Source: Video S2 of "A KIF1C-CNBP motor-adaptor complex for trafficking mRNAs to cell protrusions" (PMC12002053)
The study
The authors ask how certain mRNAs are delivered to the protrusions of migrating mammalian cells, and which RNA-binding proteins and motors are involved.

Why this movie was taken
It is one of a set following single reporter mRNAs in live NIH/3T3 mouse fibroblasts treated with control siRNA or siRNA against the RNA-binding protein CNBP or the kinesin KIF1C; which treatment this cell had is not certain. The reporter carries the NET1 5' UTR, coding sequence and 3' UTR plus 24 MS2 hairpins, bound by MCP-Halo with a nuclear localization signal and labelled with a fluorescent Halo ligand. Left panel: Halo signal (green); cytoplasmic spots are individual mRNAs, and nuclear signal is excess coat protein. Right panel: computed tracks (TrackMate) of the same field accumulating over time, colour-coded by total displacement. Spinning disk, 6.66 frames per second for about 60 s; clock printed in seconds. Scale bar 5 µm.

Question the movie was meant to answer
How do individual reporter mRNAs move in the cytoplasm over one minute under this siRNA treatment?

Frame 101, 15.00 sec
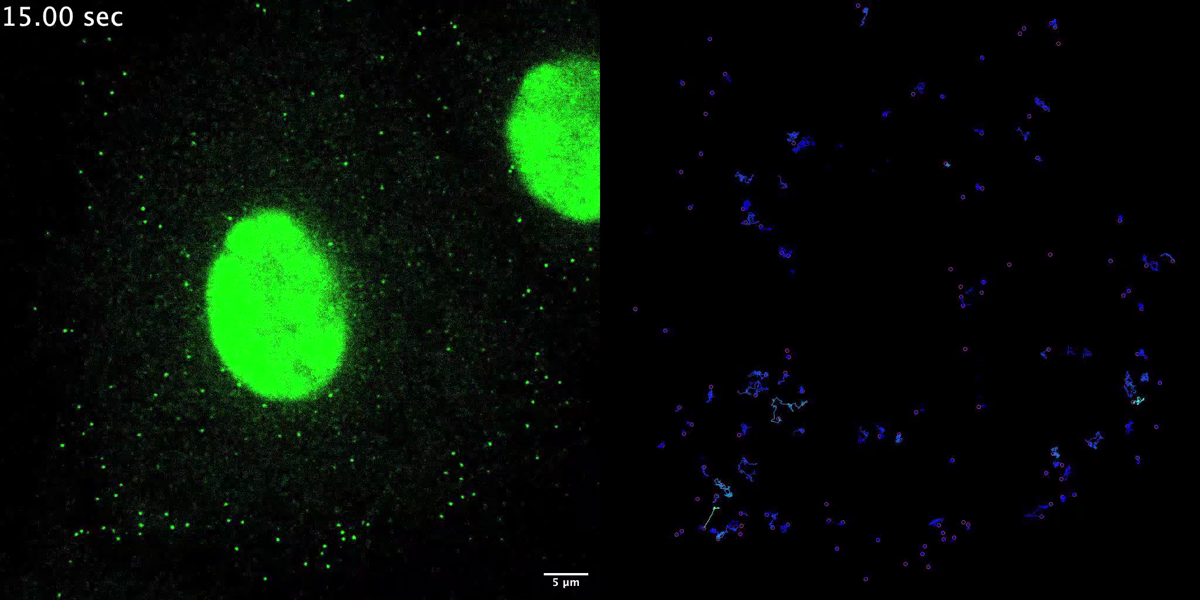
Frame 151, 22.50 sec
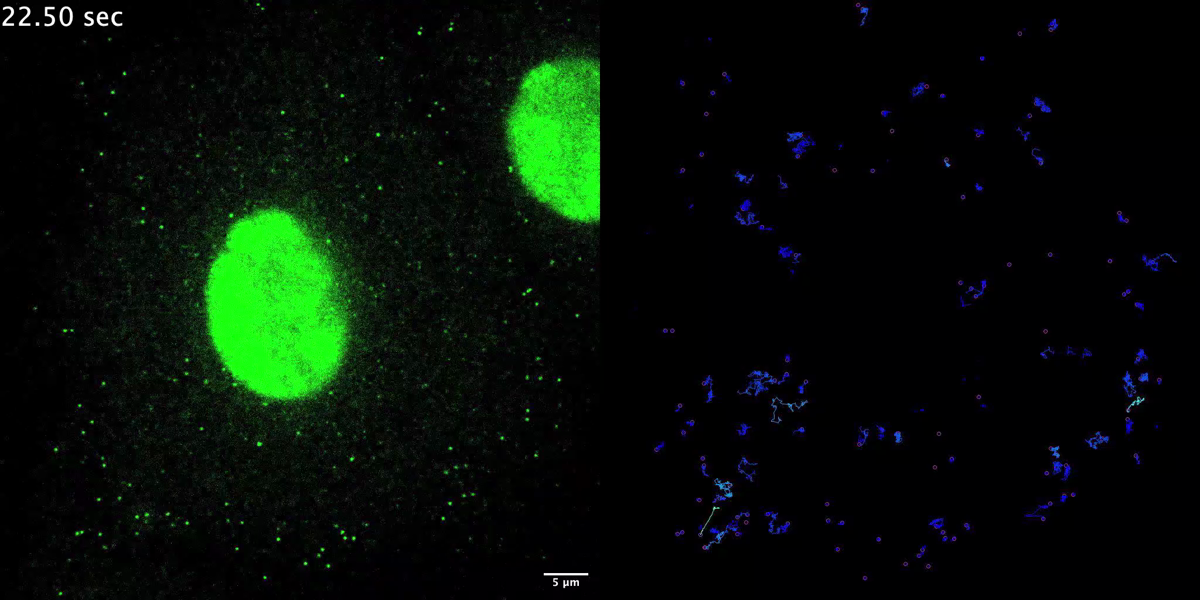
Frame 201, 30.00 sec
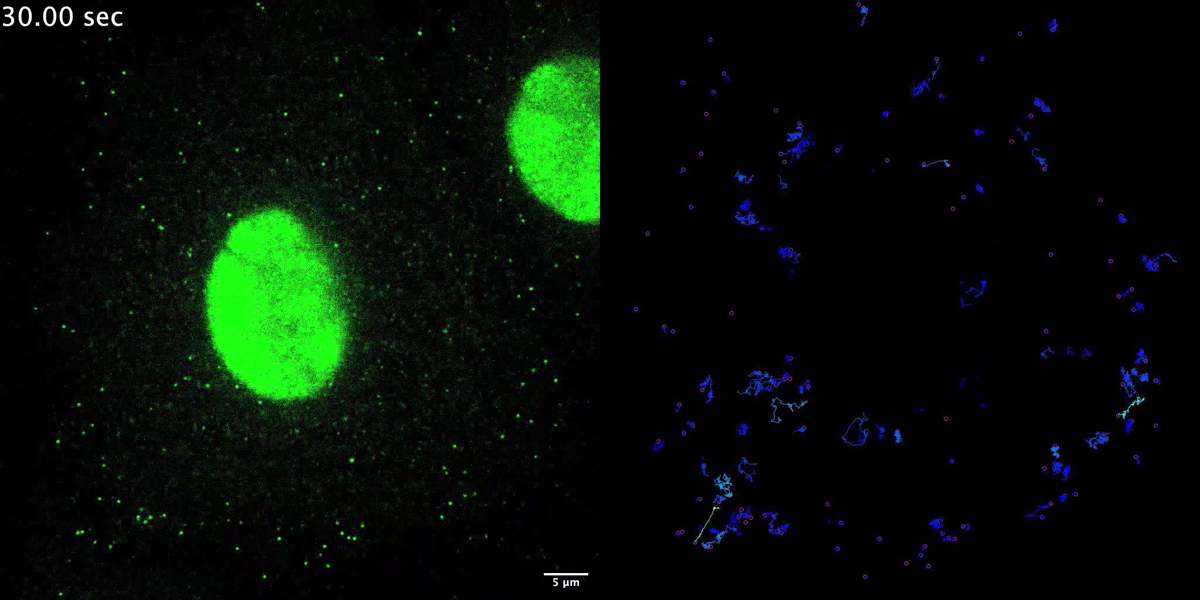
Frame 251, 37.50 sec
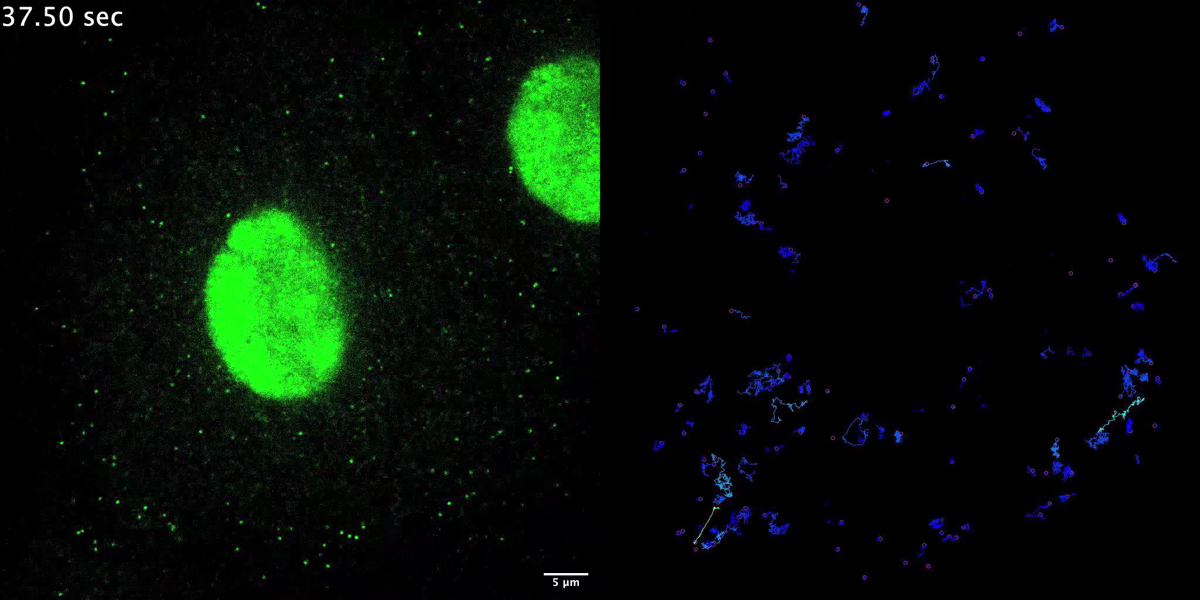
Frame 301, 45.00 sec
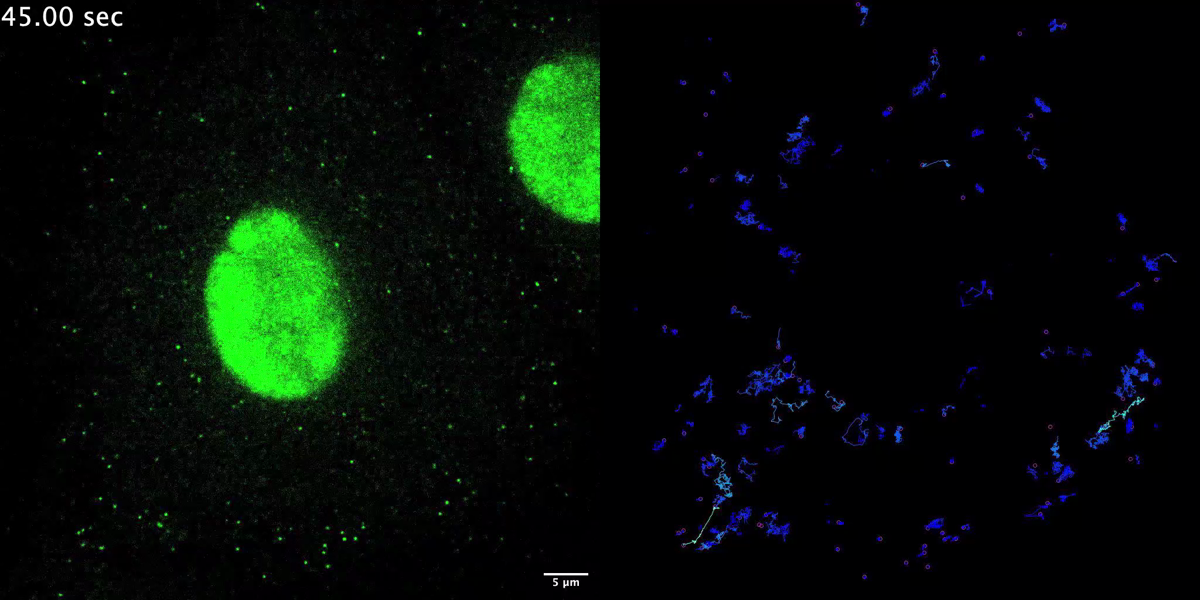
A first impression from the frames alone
Two NET1 mRNAs use one path 35 s apart, with nearly the same start and stop, and the second jumps partway back. Seen: one mRNA ran outward at 13.2-15.3 s. Its neighbour, a separate spot throughout, ran the same straight line at 48.5-50 s, stopped within about half a micron of the first one's pause, and jumped about 1.4 µm inward along that line at about 54 s. Inference: the peripheral cytoplasm may contain a fixed loading site and a fixed unloading site joined by one persistent microtubule, so the track geometry would set where mRNA is held. The stop could be a microtubule end, a crossing, or an anchoring patch. The return could be dynein or elastic recoil.

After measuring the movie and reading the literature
Two mRNAs ride the same short path
In one of three filmed fibroblasts, two separate messenger RNA molecules near the cell edge ran outward along the same 3 µm straight line 35 seconds apart, starting and first stopping within 0.2 µm of each other, and the second then moved 1.8 µm back; one long-lived microtubule used twice is the simplest reading, and fixed loading or unloading sites are not shown.

What cannot be tested comes first: no microtubule or motor is labelled and nothing is inhibited, so track and motor are inferred, and the case is one pair of molecules in one of three cells.

The event itself is real. At the lower-left edge of this fibroblast two NET1 reporter mRNAs rested about 0.8 µm apart. At 13.4 s the first ran 3.05 µm outward in a nearly straight line and slowed at about 15.5 s. The second wandered for 35 s, came to rest 0.19 µm from the first one's start, then ran 3.32 µm in the same direction to within 0.17 µm of the first one's pause. The raw kymograph shows both runs, and the second spot is found in every frame from 86 to 325, never within 7 px of another bright spot. After a 3.6 s pause it went 1.8 µm back along the line, not 1.4 µm, and stayed there.

Three traverses of one line at 1.4-2.3 µm/s fit one persistent microtubule carrying mRNA both ways. Earlier work shows that such runs need microtubules and KIF1C, and KIF1C cargoes commonly move both ways, so dynein is the likely but untested cause of the return. Two parallel microtubules cannot be separated from one at this resolution.

Chance is the main doubt. Long runs matching this closely arise in 0.5% of random placements pooled over three movies, but 9% with looser limits, and mere path overlap is expected about 0.6 times over the three movies. The case was chosen after the fact, and 0 of 2 other movies repeat it.

Fixed loading and unloading sites are not supported. The first mRNA crept on, stepped 0.8 µm further near 29 s and later left; the second went inward. A third mRNA had lingered 0.24-0.75 µm from the stop until 11.7 s, but the stop is occupied in 16% of frames, about the 95th percentile of random points in the same lamella. The shared start is partly built in, since the two were neighbours.

The paper draws the first track in Fig. 4A, in what appears to be this cell, as its siCNBP example; the second run lies over it. Fig. S4 plots only displacement and linearity. Repeated use of selected microtubules is established for single kinesin motors. I found no printed example for two single mRNAs, within a limited search. Longer movies with labelled microtubules could count how often stops recur.

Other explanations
1. Fixed loading and unloading sites on the track: about 0.1. For: start and stop match 0.19 and 0.17 µm; given the shared line only 6-7% of runs have A's length within 0.3 µm; a third mRNA dwelt nearby. Against: A moved on, B left after 3.6 s; the stop holds a spot in 16% of frames, about the 95th percentile of random lamella points (16.6%), so not clearly special, and start 17% likewise; 35% of random run pairs match in length to 0.3 µm; B was A's neighbour, so the shared start is partly built in.
2. Two or more nearly parallel microtubules in a narrow protrusion: about 0.22. B is offset by up to 0.23 µm, and diffraction-limited data cannot separate this from one track.
3. Microtubule end as cause of A's pause: about 0.25 (compatible with the best reading). For: background falls from 7.5 to 2.7 grey levels along the run, so it ends in very thin lamella. Against: A went 0.8 µm further; a growing end could allow this.
4. Linking error or swap: below 0.03.
5. Drift: below 0.02; neighbours did not move with the runs.
6. Elastic recoil for the return: about 0.2; against: 3.6 s delay, 1.8 µm/s, same line. Untested.

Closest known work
Nearest: PMC2749942 (passages read): single kinesin-1 motors move repeatedly on the same few tracks, a subset of stable microtubules, and several KIF17 events follow one microtubule. Same: track reuse. Differs: motors, not mRNAs. Left as new: two identified single mRNAs on one path with matching ends, one pair.
PMC8594469 (passages read): NET1 3'UTR mRNAs run on microtubules with KIF1C at 2.6 µm/s; discussion says these mRNAs are anchored at plus ends of detyrosinated microtubules by APC. Same cargo and likely motor; no paired paths in the passages read.
PMC6584639 (passages read): KIF1C cargo moves both ways, Hook3 may link KIF1C and dynein; covers the return.
PMC11996680 (abstract opening only): KIF1C activates dynein through HOOK3.
PMC5563073 (passages read): RNA granules dock at axon branch sites; different cell and scale.
PMC6639073 (passages read): protrusion mRNAs mostly static, few short directed moves, clusters at tips.

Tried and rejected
Identity swap; drift; duplicated frames; stop or start as an occupancy hot spot (not clearly above random); stop as a permanent end (A moved on); further reused paths in three movies by overlap and end-match tests and 24 kymographs (none convincing); a fibre under the path in the median image (nothing seen).

